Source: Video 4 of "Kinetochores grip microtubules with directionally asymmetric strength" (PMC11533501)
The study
The authors assemble single budding yeast kinetochores from whole-cell lysate onto short centromeric DNAs tethered by one end to a passivated coverslip, let them capture microtubules, and study the attachments by TIRF microscopy. Other experiments use a laser trap.

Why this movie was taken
It is part of the mapping of where kinetochore components lie relative to the DNA tether point. It is an in vitro assay, with no cells. This kinetochore holds a taxol-stabilized microtubule by its side, off-center. A syringe pump drives gentle buffer flow (0.6 ml/min) whose direction is periodically reversed. Left: Ndc80-GFP, a microtubule-binding kinetochore protein (cyan; overlap with magenta can look white), and the Alexa 647-labeled microtubule (magenta); scale bar 4 µm. Right: zoom on the Ndc80-GFP spot in grayscale; the vertical yellow line marks the approximate tether point; scale bar 1 µm. The microtubule is not polarity-marked. Frames were collected every 200 ms; playback is 60 frames per second. No clock is printed.

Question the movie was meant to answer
How do the microtubule and the Ndc80-GFP spot behave under the changing flow, and where is the spot relative to the tether point?

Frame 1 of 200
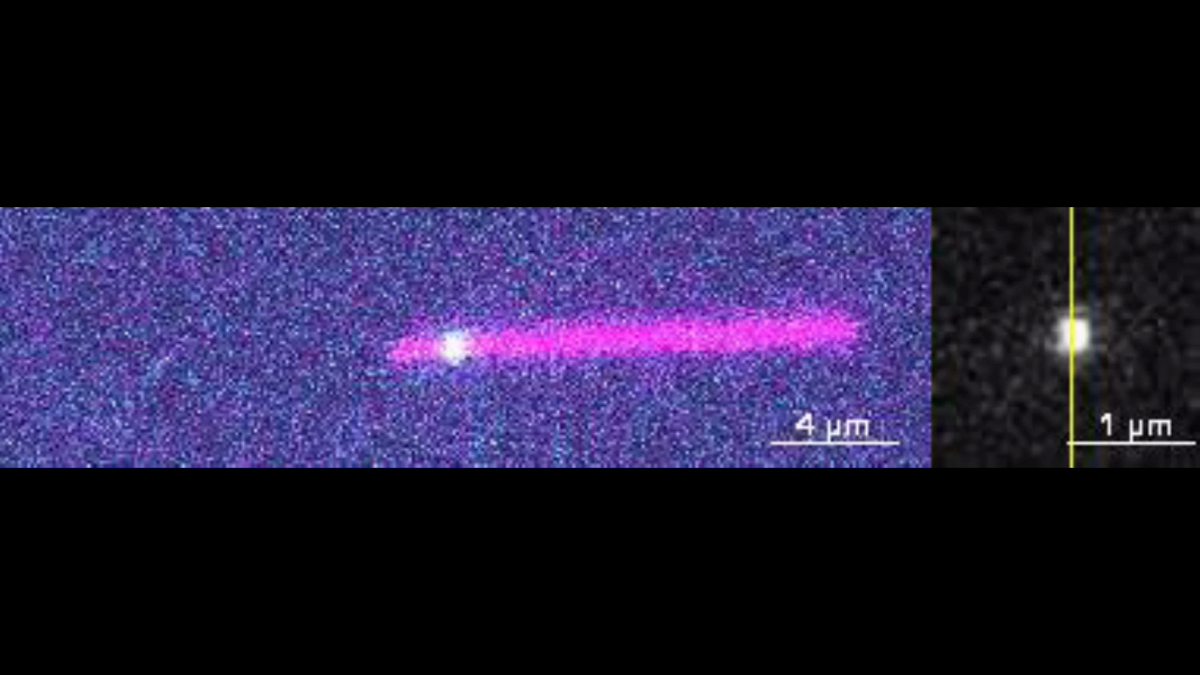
A single budding yeast kinetochore, built from lysate proteins on a short centromeric DNA, here links two things: a coverslip, through one end of that DNA, and the side of a taxol-stabilized microtubule. In cells, inner kinetochore proteins grip a centromeric nucleosome, and linkers such as Mif2, the CCAN and the Mis12 complex connect it to Ndc80 complexes, long rods whose far ends bind the microtubule lattice. Taxol suppresses tubulin turnover, so the filament should serve as a fairly stiff sail that catches flow without growing or shrinking.

The kinetochore is holding the lattice off-center: the compact Ndc80-GFP spot sits about 2 µm from one end of a roughly 15 µm microtubule, leaving a long arm of nearly 13 µm. Drag on that arm should exceed drag on the short one, so the long arm probably points downstream, although one frame cannot show flow direction. Ndc80-GFP lies just to the long-arm side of the tether mark, by perhaps tens of nanometers, as expected if drag is stretching the DNA and kinetochore. Reversing flow will test whether the microtubule swivels about this attachment, whether Ndc80 switches to the other side of the tether, and whether the grip holds its place on the lattice.

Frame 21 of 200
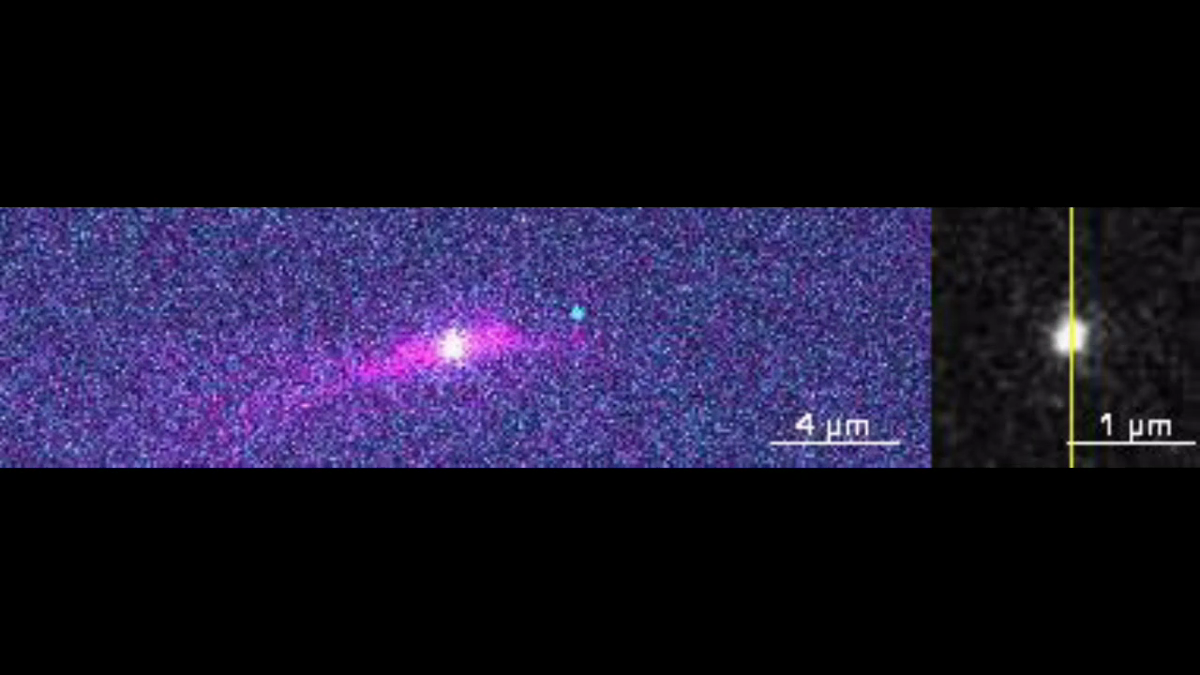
The kinetochore is acting as a swivel: it keeps hold of the lattice while the microtubule swings about it. For about 3.8 s the long arm lay on one side, scattering by only about a degree, as expected under constant drag. Then, within a single 0.2 s interval, it was carried to the opposite side, consistent with flow reversal. The long arm now trails obliquely and fades with distance, probably because it is still swinging and has lifted out of the shallow TIRF field, not because tubulin has been lost.

A short arm of about 2 µm remains beyond Ndc80-GFP, now on the other side. This favors rotation about a held lattice site over sliding, which would need some 11 µm of travel in that time, although the filament carries no polarity mark to prove it. In the last 0.4 s before the flip, Ndc80-GFP drew back by roughly 13 nm, from about 23 nm downstream of the tether mark to about 10 nm. The flexible DNA and linker proteins were probably recoiling as drag fell. The spot has now passed the mark by about 14 nm, so they are probably beginning to re-extend along the new pull.

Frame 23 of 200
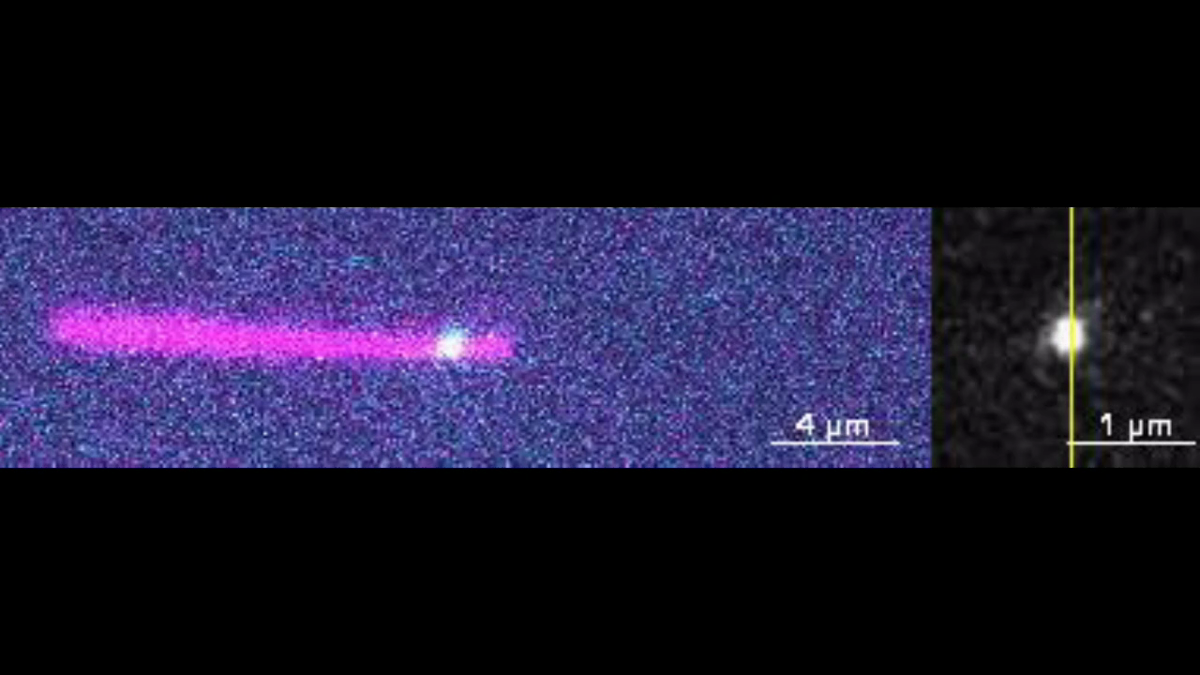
The microtubule has finished its swing and is now held out straight by the reversed flow, pivoting on a kinetochore that kept its grip. Within 0.2 s the long arm came back into clear view at nearly full length, and by 0.4 s it lay almost along the flow axis. That supports the earlier reading that it had faded through lifting from the TIRF field, perhaps with motion blur, and had not lost tubulin. Its small tilt changed sign as it settled. Inertia is negligible at this scale, so thermal motion or uneven flow probably caused this; the far end is also blurred more widely, as expected for a free arm waving about a pivot.

Ndc80-GFP still sits about 2 µm from the short end, with some 12.5 µm trailing, so the side attachment shows no detectable sliding. The spot now lies roughly 35 nm downstream of the tether mark, opposite its starting side, so drag has probably re-extended the DNA and linkers. These distances use the scale bar of the zoomed view. The same crossing looks about twice as large by the bar of the wider view, so direction is secure but absolute offsets are uncertain by a factor of two.

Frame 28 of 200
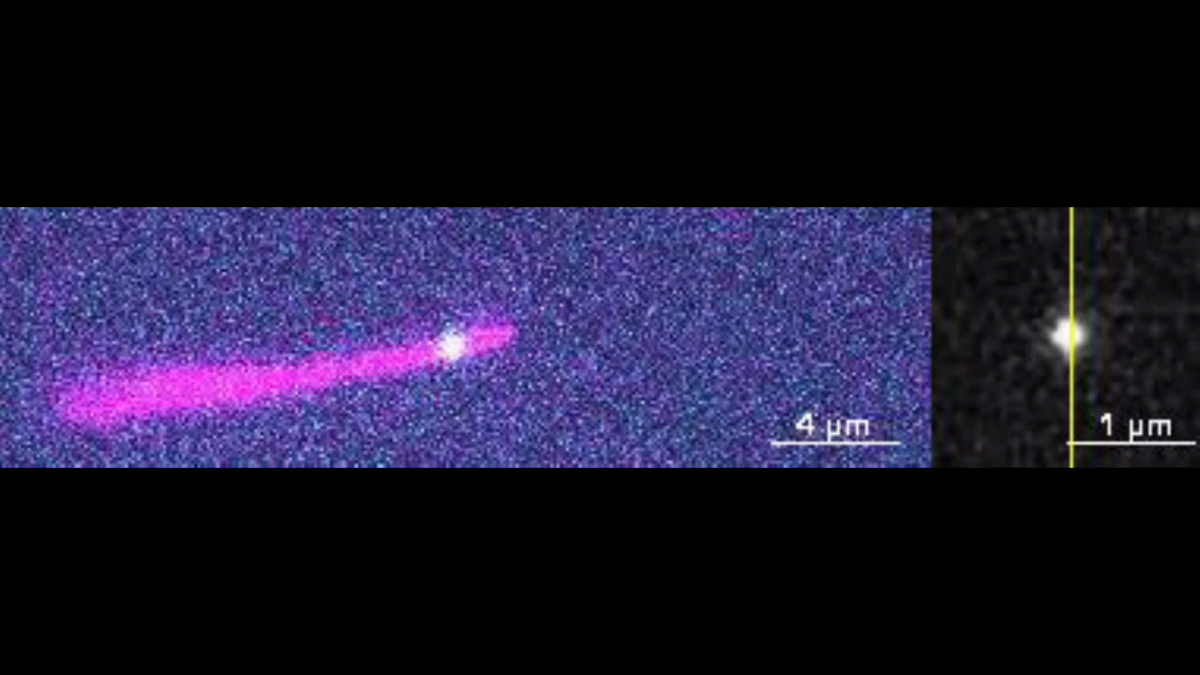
The kinetochore still lets the microtubule pivot while keeping its hold, and the filament now wavers about the flow axis like a weathervane. Over about 0.8 s the tilt passed slowly through alignment. In the last 0.2 s the long arm swept further off-axis, to roughly 8-9°, while the short arm tipped the opposite way, as expected for a stiff lever turning about Ndc80. The arm scattered by only about a degree under the first steady flow, so thermal rotation alone is an unlikely cause and uneven flow is more probable. Weakening flow would allow it too, but the long arm remains downstream. The lattice curves gently back toward the flow axis distally, perhaps bent by drag or thermal motion.

The outer 2-3 µm of the long arm faded for about 0.4 s and then returned, probably because the free end bobbed out of the TIRF field.

Ndc80-GFP remains about 2 µm from the short end and a few tens of nanometers downstream of the tether mark, without measurable change. Swiveling therefore caused no visible sliding, and the tether's extension along the flow appears to have settled.

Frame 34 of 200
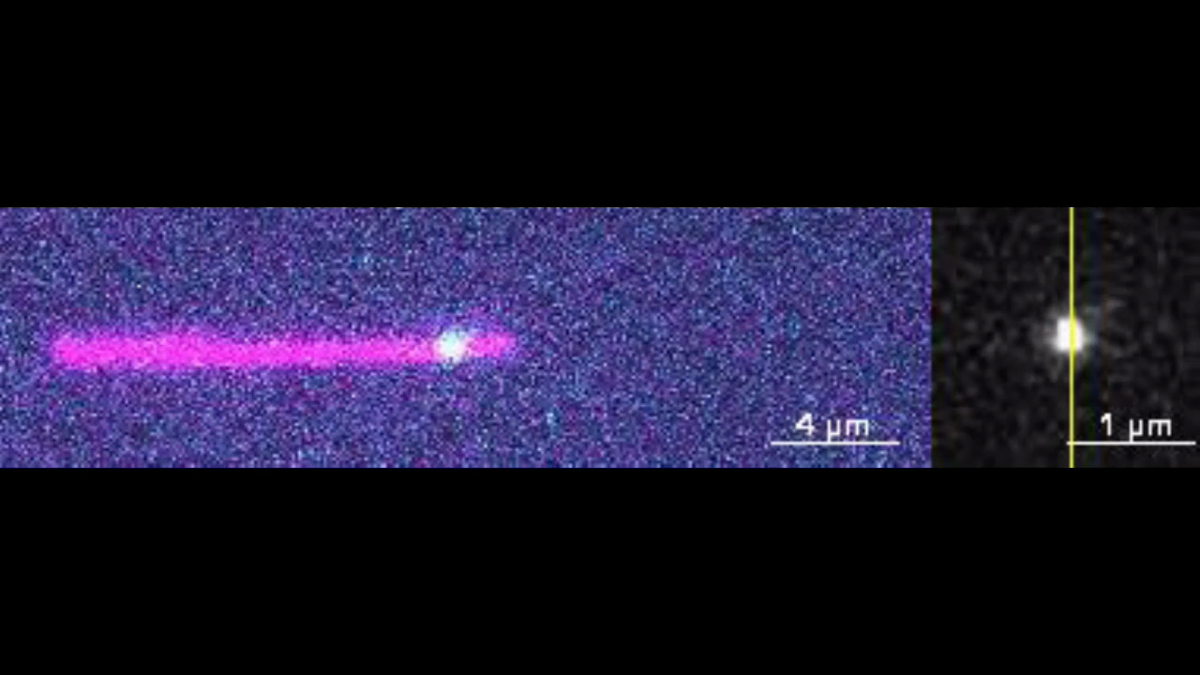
Flow is turning the tilted microtubule back into line, and the kinetochore offers little visible resistance to the swivel. The long arm held at about 8-9° for roughly 0.4 s, dropped to near 4° within 0.2 s, rebounded slightly, and is now within about a degree of the flow axis. Drag explains the return. Thermal kicks should turn a filament this long by only a degree or two per frame, so they may account for the small rebound, while the larger swing was more probably driven by uneven flow. The prompt return argues against a lasting loss of flow as the cause of the tilt. The distal curve has straightened, so that bend was elastic and temporary, and the outer end is clear again.

Ndc80-GFP stays about 2 µm from the short end and perhaps 30 nm downstream of the tether mark, without measurable change. That fits: a 9° tilt barely alters the pull along the flow axis, so the extension of the DNA and linkers should hold steady. The side attachment still shows no sliding.

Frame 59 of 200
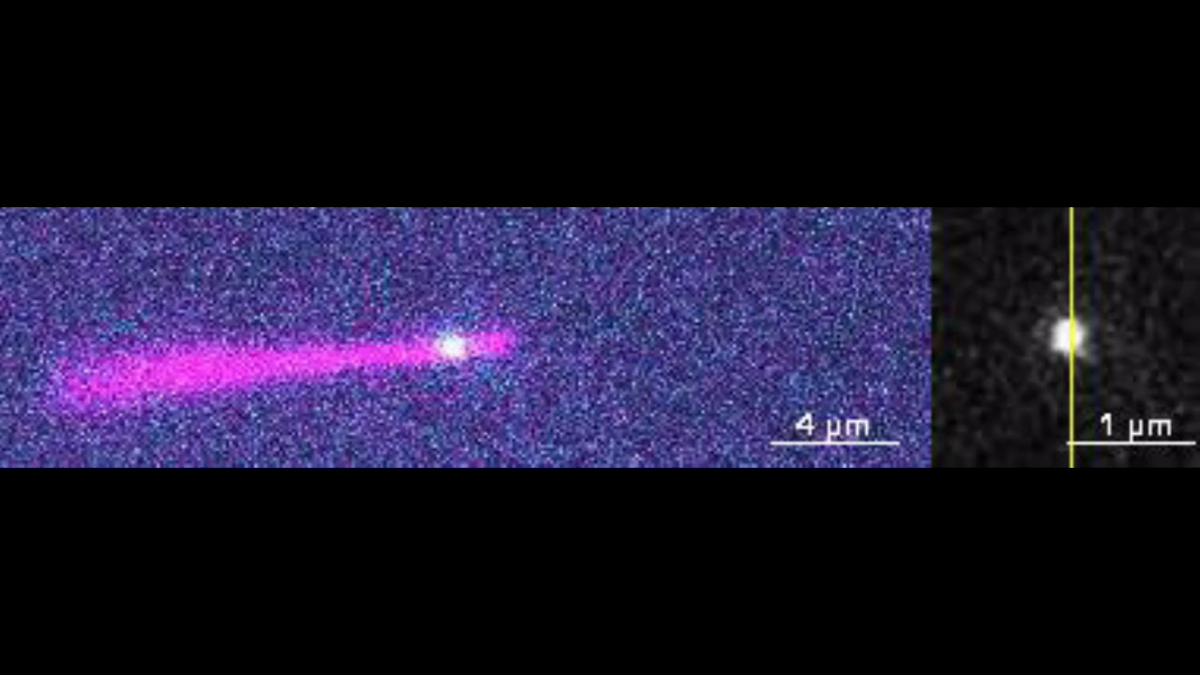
The kinetochore held its side attachment under steady load for most of these 5 s, and only the free end of the microtubule has now become unsteady. In the sampled moments the long arm tilted to about 4° and then stayed near 3° for some 3 s, always to the same side. Drag and thermal motion therefore seem to balance around a slightly oblique direction, so the true flow axis is probably a few degrees from the one I assumed earlier.

The arm now tilts about 6°, and its outer 2-3 µm is dim and broadened while the lattice near Ndc80-GFP stays sharp. The tip is probably waving or lifting from the TIRF field, as before. This could be thermal, or the first sign of weakening flow before a reversal.

Ndc80-GFP remains about 2 µm from the short end and roughly 30 nm downstream of the tether mark. The kinetochore thus shows no detectable sliding or progressive stretch under sustained pull, and no recoil yet to indicate that drag has dropped.

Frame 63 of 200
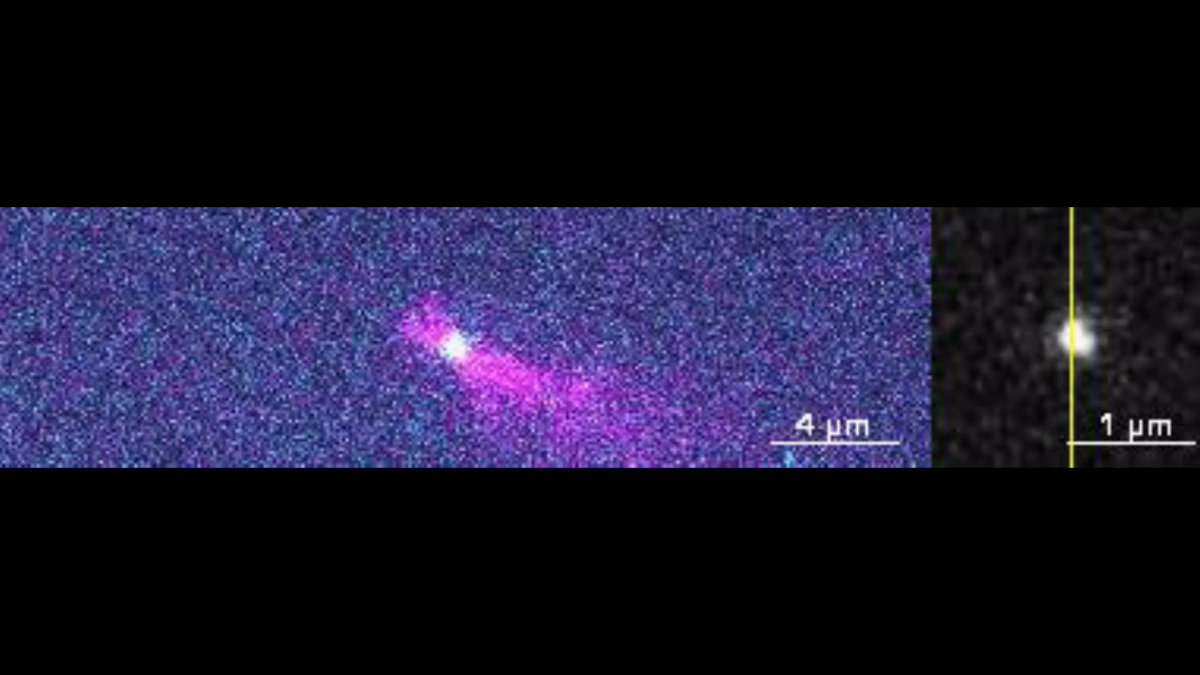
The flow has reversed again, and the kinetochore has let the microtubule swing round without letting go. For about 0.6 s the long arm tilted steadily from about 6° to nearly 14°, while its signal faded progressively inward from the tip. Within the next 0.2 s it crossed to the opposite side. The unsteadiness I left open earlier was therefore probably the start of this reversal: drag weakened, then pushed the arm back toward its pivot, letting it tip and lift from the TIRF field. The arm apparently swept round on the side it was already leaning toward. The short arm now lies more steeply than the long arm, so drag is probably bending the lattice downstream, though motion blur contributes.

Ndc80-GFP eased back toward the tether mark by about 10 nm in the last 0.4 s before the flip, as it did before the first one. During the flip it crossed the mark by some 55 nm, to about 30 nm on the new downstream side. The DNA and linkers probably relaxed as drag fell and then re-extended along the new pull. About 2 µm of short arm persists, again favoring swiveling over sliding.

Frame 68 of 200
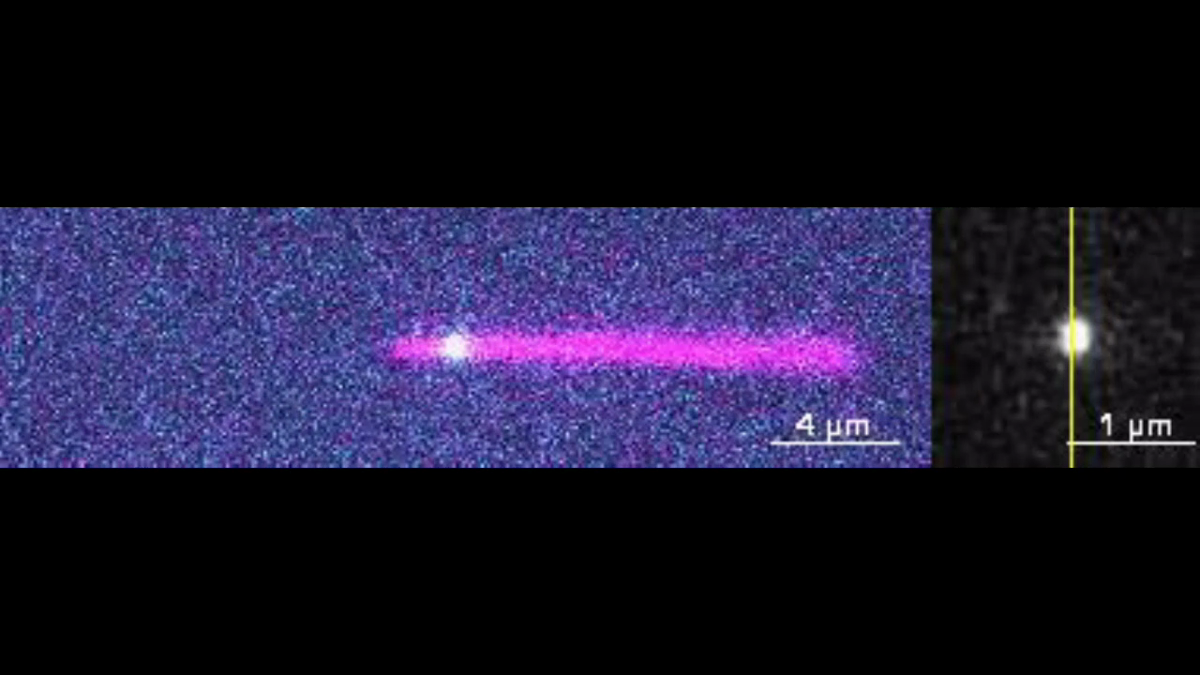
The kinetochore has let the microtubule finish its second flip and is again holding it downstream by the original site on its side. The swing slowed as it aligned: most of the steep tilt and bend was gone within 0.2 s, then the long arm settled from about 11° to near 1° over the next 0.8 s, without overshoot. Drag turns a filament less strongly as it nears the flow axis, so this fits a viscous, freely swiveling lever. The short arm straightened with it, so the bend was elastic or partly motion blur.

Signal returned progressively from Ndc80-GFP out to the tip, restoring roughly 12.5 µm of long arm, as expected if the filament was drawn back into the TIRF field.

Ndc80-GFP stays about 2 µm from the short end, so two reversals have produced no detectable sliding. It remains some 20-25 nm downstream of the tether mark, without a measurable trend; the DNA and linkers had apparently re-extended mostly before the filament aligned.

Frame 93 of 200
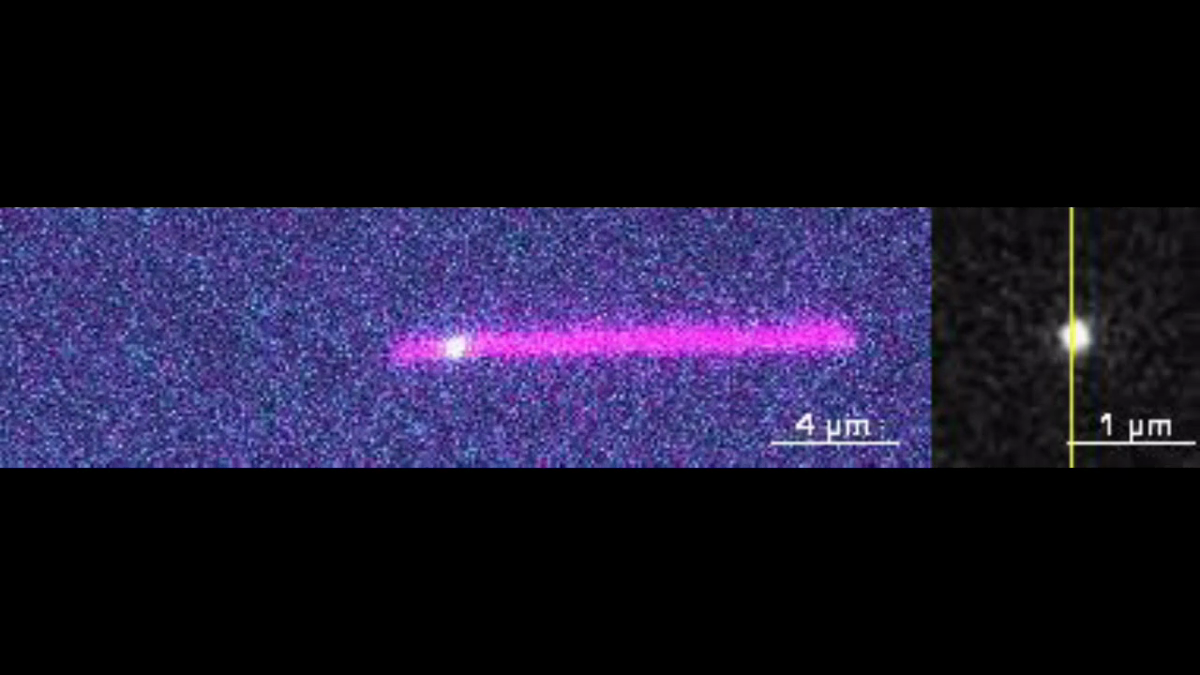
The kinetochore is bearing a steady pull through these 5 s, and its side attachment neither slides nor stretches measurably. The long arm stays downstream at about 12.5 µm and the short arm at about 2 µm, so the lattice is not creeping through the Ndc80 grip, and the taxol-stabilized filament keeps its length.

Within 0.8 s the long arm moved through about 3° to the other side of horizontal. It then stayed there, near 2°, apart from brief excursions to about 4.5-6°. Drag therefore seems to balance thermal motion around that direction, and my earlier "settled near 1°" was probably not yet the mean alignment. This mean tilt lies on nearly the same line as the one seen in the opposite flow, which supports a flow axis a few degrees from the one I first assumed. The arm stays well lit to its tip, with no sign of the lifting or growing tilt that preceded the last reversal.

Ndc80-GFP remains some 25 nm downstream of the tether mark, a little less than its roughly 30 nm offset in the opposite flow. This near symmetry suggests that the DNA and linkers extend similarly in both directions, with the anchor close to the midpoint.

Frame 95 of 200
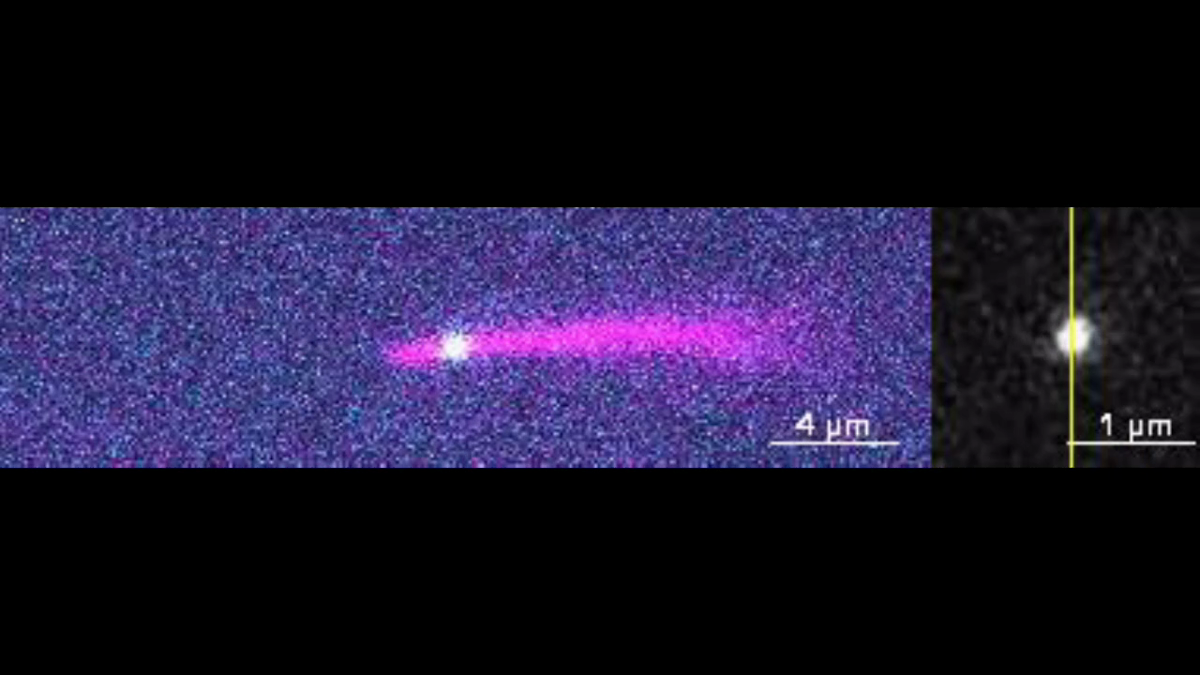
The microtubule's free arm has abruptly become unsteady while the kinetochore keeps its side grip, perhaps at the start of another reversal. Within 0.2 s the outer half of the long arm broadened. By 0.4 s its outer 3-4 µm had dimmed and spread, with faint signal persisting beyond the bright part, so the tip is probably waving and lifting from the TIRF field, as it did before the last flip. The arm near Ndc80-GFP tilts slightly more and arches back distally, while the short arm tips the opposite way, as expected for a flexible lever pivoting on the kinetochore.

Ndc80-GFP sits about 20 nm downstream of the tether mark, within its usual scatter, so the spot does not yet report any easing of the pull on the DNA and linkers. A brief disturbance of the arm remains possible, since it has not flipped. About 2 µm of short arm remains, so sliding is still undetectable.

